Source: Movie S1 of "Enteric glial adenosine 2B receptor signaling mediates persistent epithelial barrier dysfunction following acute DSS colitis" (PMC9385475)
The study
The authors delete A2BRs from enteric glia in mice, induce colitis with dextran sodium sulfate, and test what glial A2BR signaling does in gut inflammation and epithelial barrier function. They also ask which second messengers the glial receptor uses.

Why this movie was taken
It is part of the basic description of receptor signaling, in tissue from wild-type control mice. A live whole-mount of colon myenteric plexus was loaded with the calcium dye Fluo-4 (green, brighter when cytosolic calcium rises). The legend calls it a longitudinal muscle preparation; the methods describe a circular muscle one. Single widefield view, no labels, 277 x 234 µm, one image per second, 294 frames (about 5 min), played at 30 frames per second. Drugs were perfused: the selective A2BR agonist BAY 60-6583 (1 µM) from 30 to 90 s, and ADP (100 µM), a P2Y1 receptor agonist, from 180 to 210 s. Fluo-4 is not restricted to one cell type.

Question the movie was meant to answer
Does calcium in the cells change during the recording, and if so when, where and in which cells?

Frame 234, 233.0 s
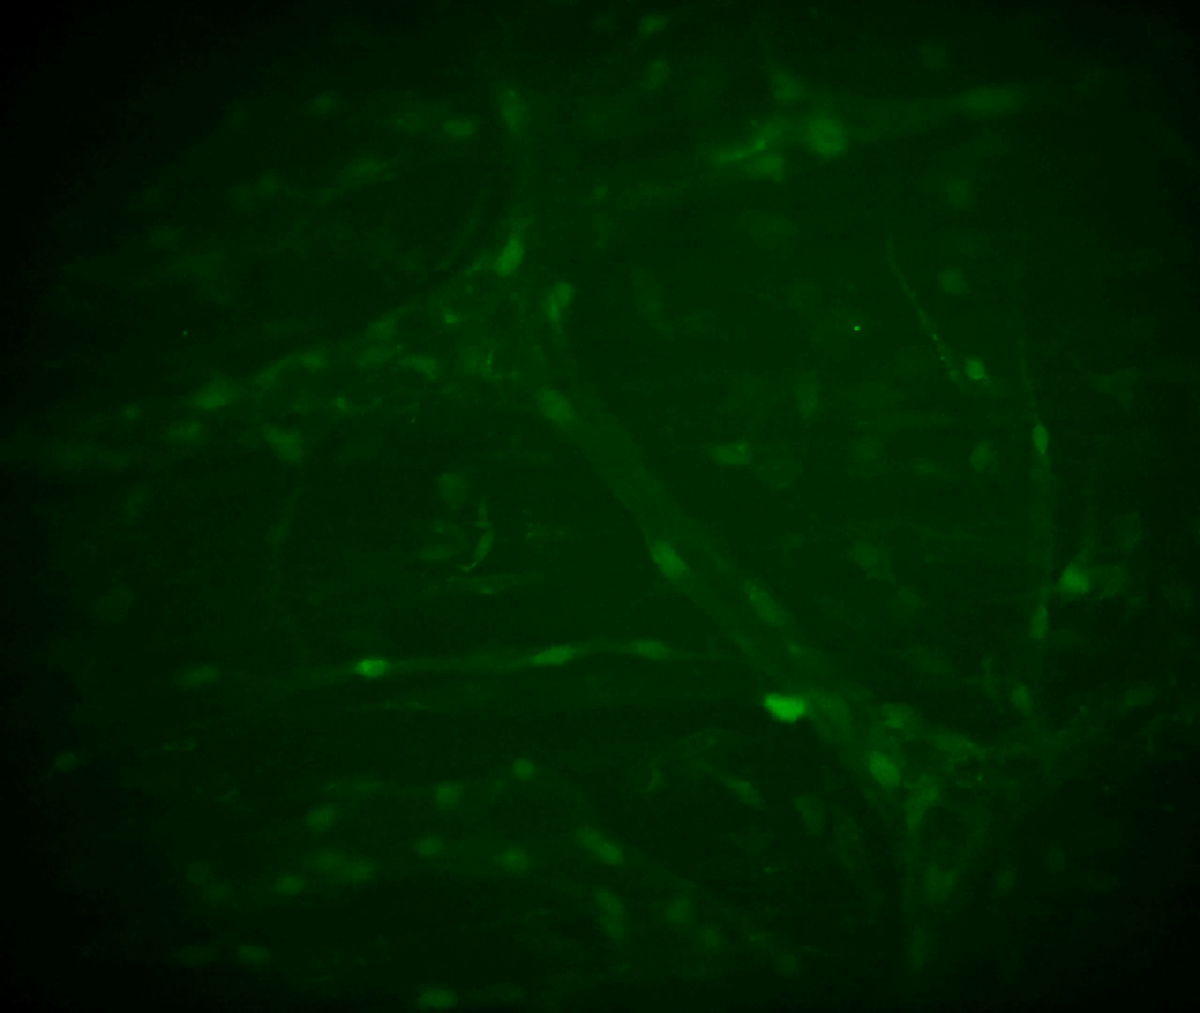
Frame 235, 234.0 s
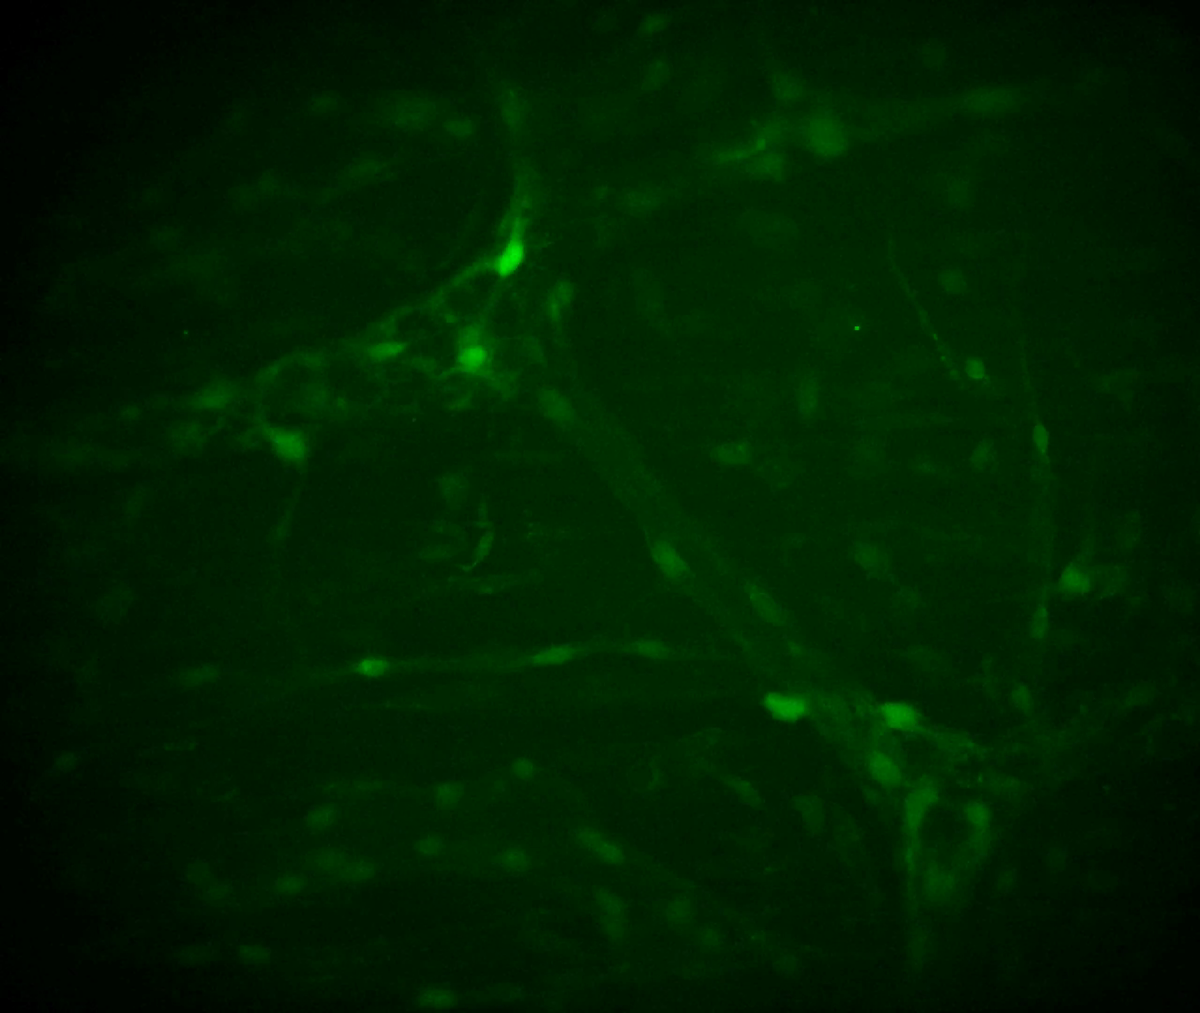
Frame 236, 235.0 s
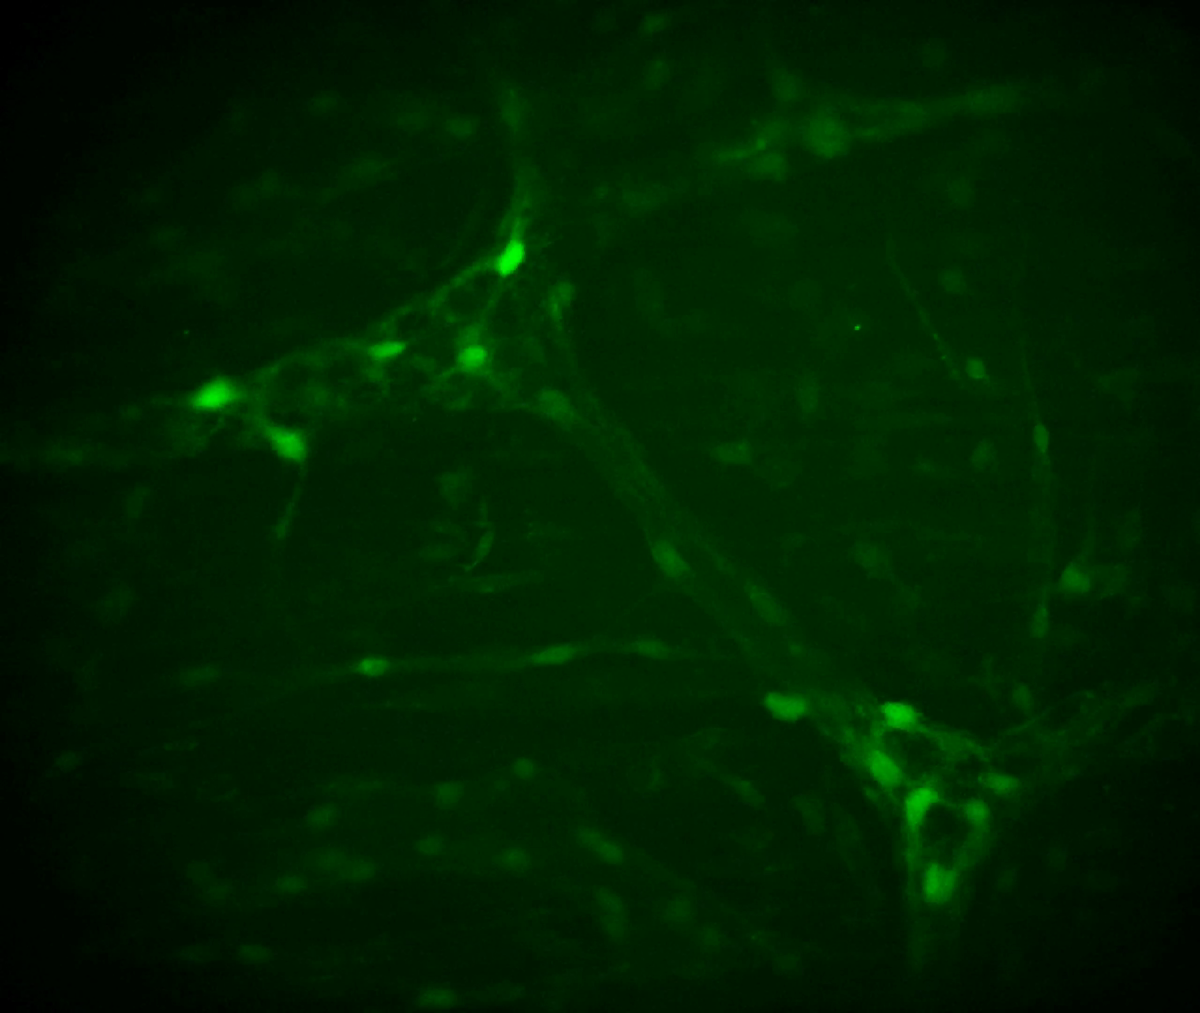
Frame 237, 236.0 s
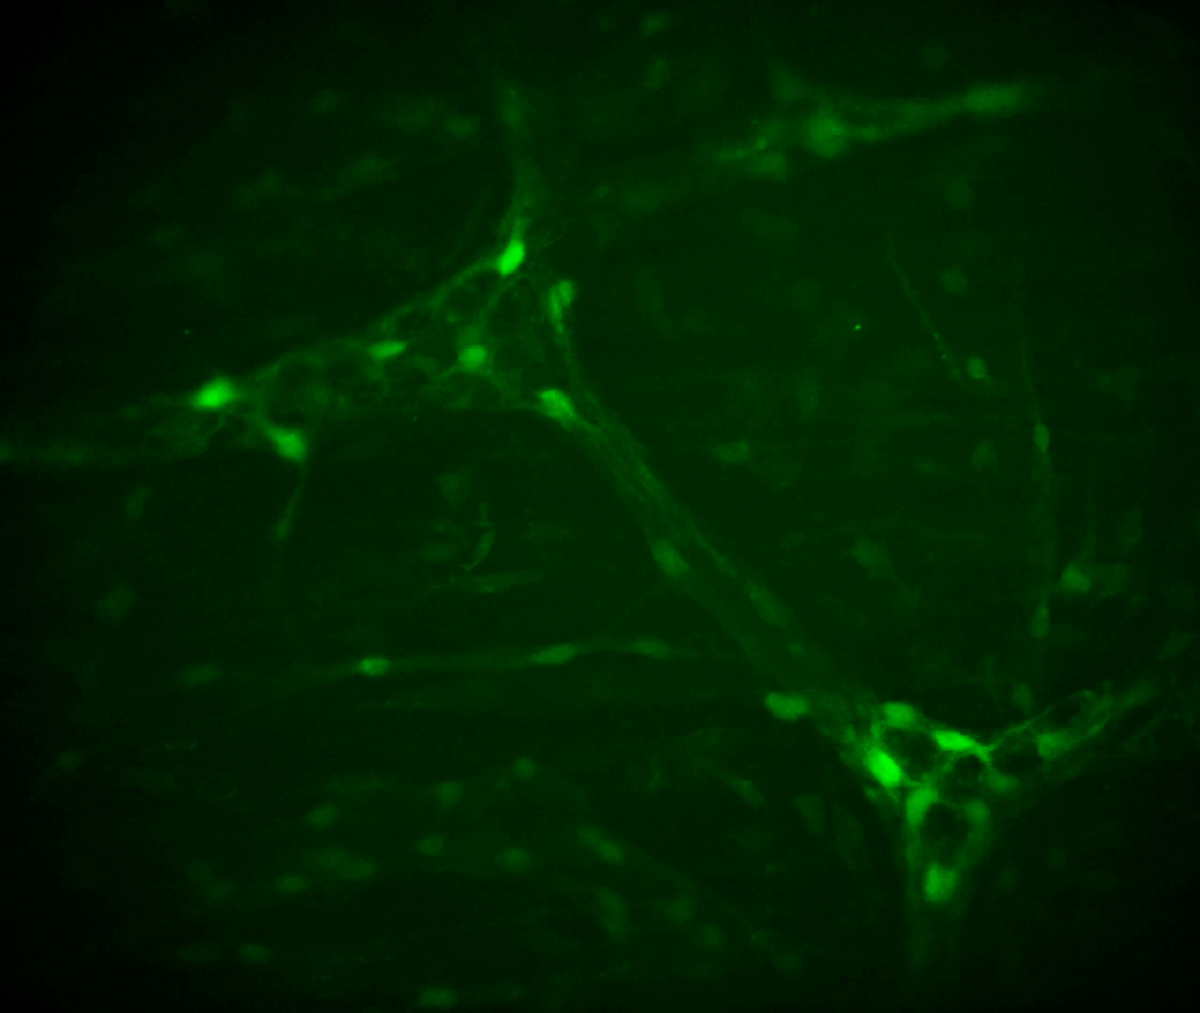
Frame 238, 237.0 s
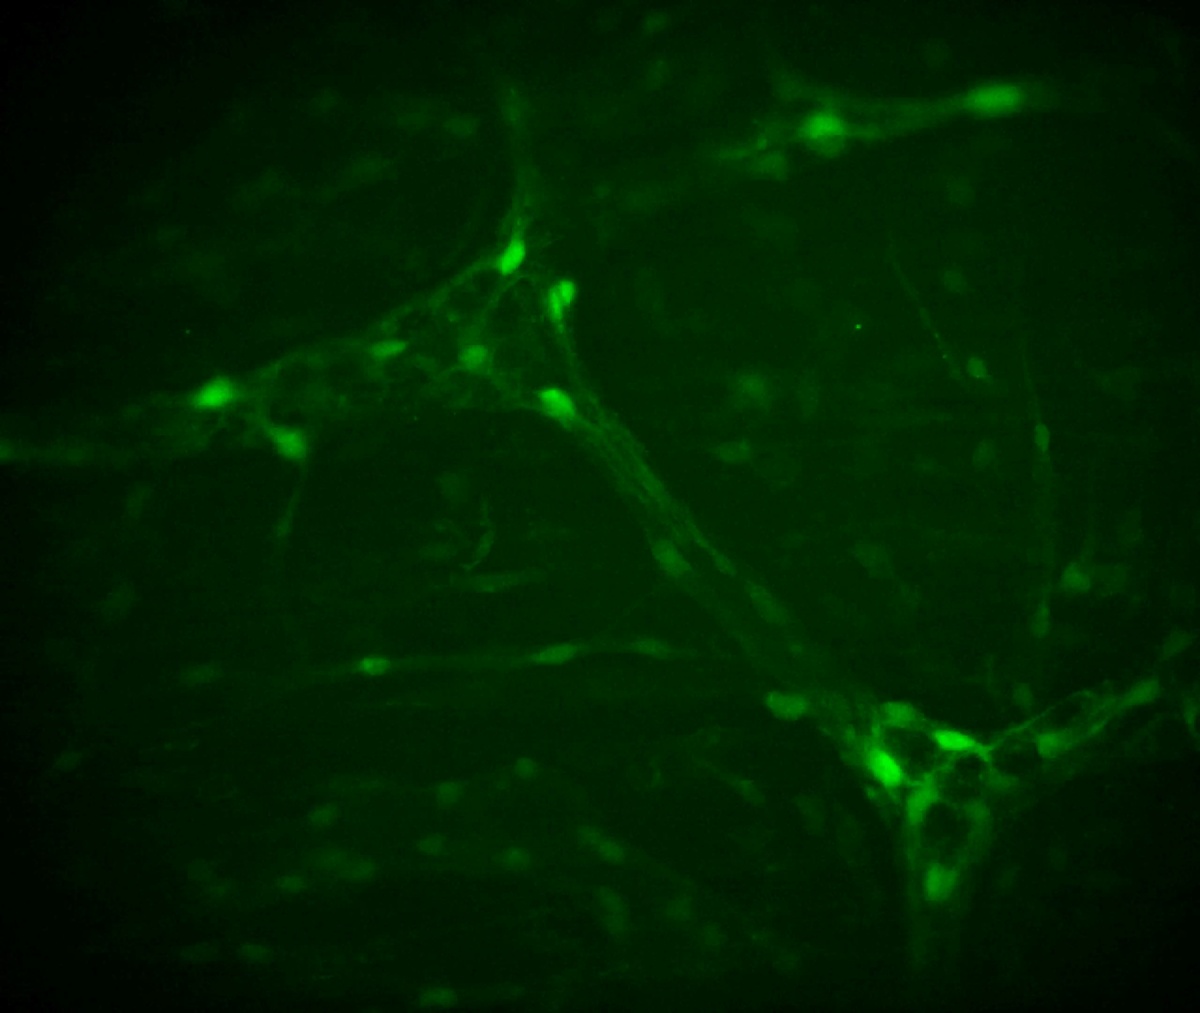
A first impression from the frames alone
Two ganglia about 140 µm apart start a network-wide calcium rise within the same second. Seen: between 233 and 234 s several cells and branches of the upper cluster jump while lower-cluster cells rise too; mid-tract cell bodies do not respond, and the upper tract fibres brighten only after the clusters. Knowledge: glial calcium waves travel at roughly tens of micrometres per second at most, so they would need several seconds to cross. Inference: the trigger was fast or shared. Purine-excited neurons firing in both ganglia and activating their glia is an attractive possibility; simultaneous bath arrival is the simpler one, although the upper cluster had been silent for the 19 s after the first responders fired.

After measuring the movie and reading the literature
Two gut ganglia light up almost together
In one recording of mouse colon, two of three clusters of nerve and support cells, 150 micrometres apart, began to brighten less than a second apart after ADP, with no clear signal crossing the tract between them, but most individual cells joined over several seconds and the cause (drug arrival, nerve firing or muscle contraction) was not tested.

What cannot be decided comes first. This is one event in one preparation, with one dye, no cell markers and no nerve blocker. The movie shows timing and place, not cause.

Enteric ganglia are islands of neurons wrapped in glia and joined by tracts. The first reader saw two brighten in the same second after ADP. That is real for their first cells. The upper ganglion passes 20% of its rise at 233.3 s and the lower at 234.0 s, with centres 152 um apart, and other baselines give the same answer. Pixels that do not respond hardly change, and quiet periods almost never give such events.

It is narrower than 'network-wide'. It holds for one of three ganglion pairs. In the second from 233 to 234 s, 5 of 8 upper cells, 2 of 5 lower cells and none of 3 cells in the third ganglion start; the third ganglion follows about two seconds after the upper. The lower ganglion had already responded in part at 219-227 s. Two cells outside the main clusters, 79 um apart, fired at 215-216 s and again at 231-233 s, before the large rise.

The tract does not look like the route. Its upper half brightens after the ganglion; the middle rises by under 1 grey level, and 3 of 3 cell bodies there are flat. That residue is still several times noise, so a weak or out-of-focus signal is unlikely rather than excluded.

Shared exposure to ADP, with each cell adding its own delay, is the simplest cause. Three random starts in an assumed four seconds would put this pair within one second 44% of the time. It fits poorly with the two rounds, and with cells 15 um apart differing by two seconds. A nerve burst would suit those better: the two early cells fired together in both rounds. But they are unidentified, only 2 of 4 nearby puncta follow them convincingly, and no puncta excess precedes the upper ganglion. In another study ADP excited glia first and neurons second. The tissue was also creeping before the main rise, so stretch is possible.

The paper uses this movie as a positive control; Fig. 1G plots both peaks but not their order in space. The nearest known work, PMC4639702, already shows scattered early cells, staggered glia and spread between ganglia at about 130 um/s during colonic motor complexes. What remains new is only a similar pattern under bath ADP, seen once.

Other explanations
1. Neuronal volley or motor-complex-like burst exciting glia in each ganglion, about 27%. For: two sharp-onset cells 79 um apart fire together in 2 of 2 rounds, each time before the lower ganglion (about 4 s, then 2 s); 2 of 4 small puncta tested outside ganglia follow the first cell (r 0.91, 0.81, above all circular shifts); mouse colon glia can follow neurons by 1-3 s (PMC4639702). Against: the cells are unidentified (extraganglionic glia or interstitial cells possible); the other 2 of 4 puncta do not beat the shift null (r 0.61, 0.25), and tissue around one 'positive' punctum correlates equally (r 0.90), so these may not be nerve varicosities; the first volley recruited 1 of 3 ganglia; no puncta excess preceded the upper ganglion.
2. Mechanical trigger from contraction, about 13%. For: slow creep begins near 214-216 s vertically and reverses sideways at 226-228 s, before the main rise, accelerating to about 0.2 um/s at 232-236 s; PMC4639702 ties glial calcium to distortion onset. Against: only about 0.5 um by 232 s; sideways drift continues to 258 s after calcium falls. May be part of rival 1.
3. Regenerative glial wave along the tract, about 4%: mid-tract rise only 0.5-0.9 levels while the upper tract is detected; an out-of-focus path is not excluded.
4. Imaging artefact, about 1%: non-responding pixels rise 0.2-0.4 at 234 s against 8-25 in responding ones.

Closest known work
Nearest: PMC4639702 (opened). GCaMP3 mouse colon: scattered neurons first, then ganglia in sequence at an apparent ~130 um/s, glia 1-3 s after neurons, patchy glial recruitment over 4.5 s, glial rise tied to distortion. Same: scattered early cells, staggered recruitment, ganglia starting close in time, movement. Differs: motor complexes, labelled cells. What is left as new: only that bath ADP in one Fluo-4 preparation gives a similar pattern, with two rounds.
PMC8843750 (opened): focal ADP recruits 68% of myenteric glia, neurons follow by 1-2 s; nerve stimulation recruits 82% of neighbouring glia. Differs: order opposite to a neuron-first reading; no ganglion comparison in the passages read.
PMC3801083 (opened): Fluo-4 colon ganglion, neurons immediate and glia delayed after stimulating a connective. Differs: electrical stimulus.
PMC12478476 (opened): review; colon glial ADP responses strong, partly shaped by neurons; cites calcium waves in cultured glia.
PMC12487589 (opened): connexin-43 and S100B shape neuron-glia activity; no inter-ganglion ADP timing in the passages read.
Classic papers on glial calcium during colonic motor complexes and circuit-specific glia were not found in the open collection and were not read.

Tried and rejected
Plane-front fit: weak over all 45 peaks (R2 0.26, p 0.002), not significant across the two ganglia (26 peaks, R2 0.18, p 0.10); several peaks belong to one cell's processes, so p values are optimistic. Pre-glial varicosity search at the upper ganglion: 7 positive and 7 negative puncta at 233 s, no excess over motion. Puncta-sentinel correlation: 2 of 4 positive, one of those with equally correlated surroundings. Faint 232-233 s rise: lies in responding areas after local registration, so it is early onset. Wrong baseline as the source of the synchrony: rejected, four baselines agree. Tract kymograph: no clear crossing, small residual of 0.5-0.9 levels unexplained. Brightness or motion artefact: rejected.

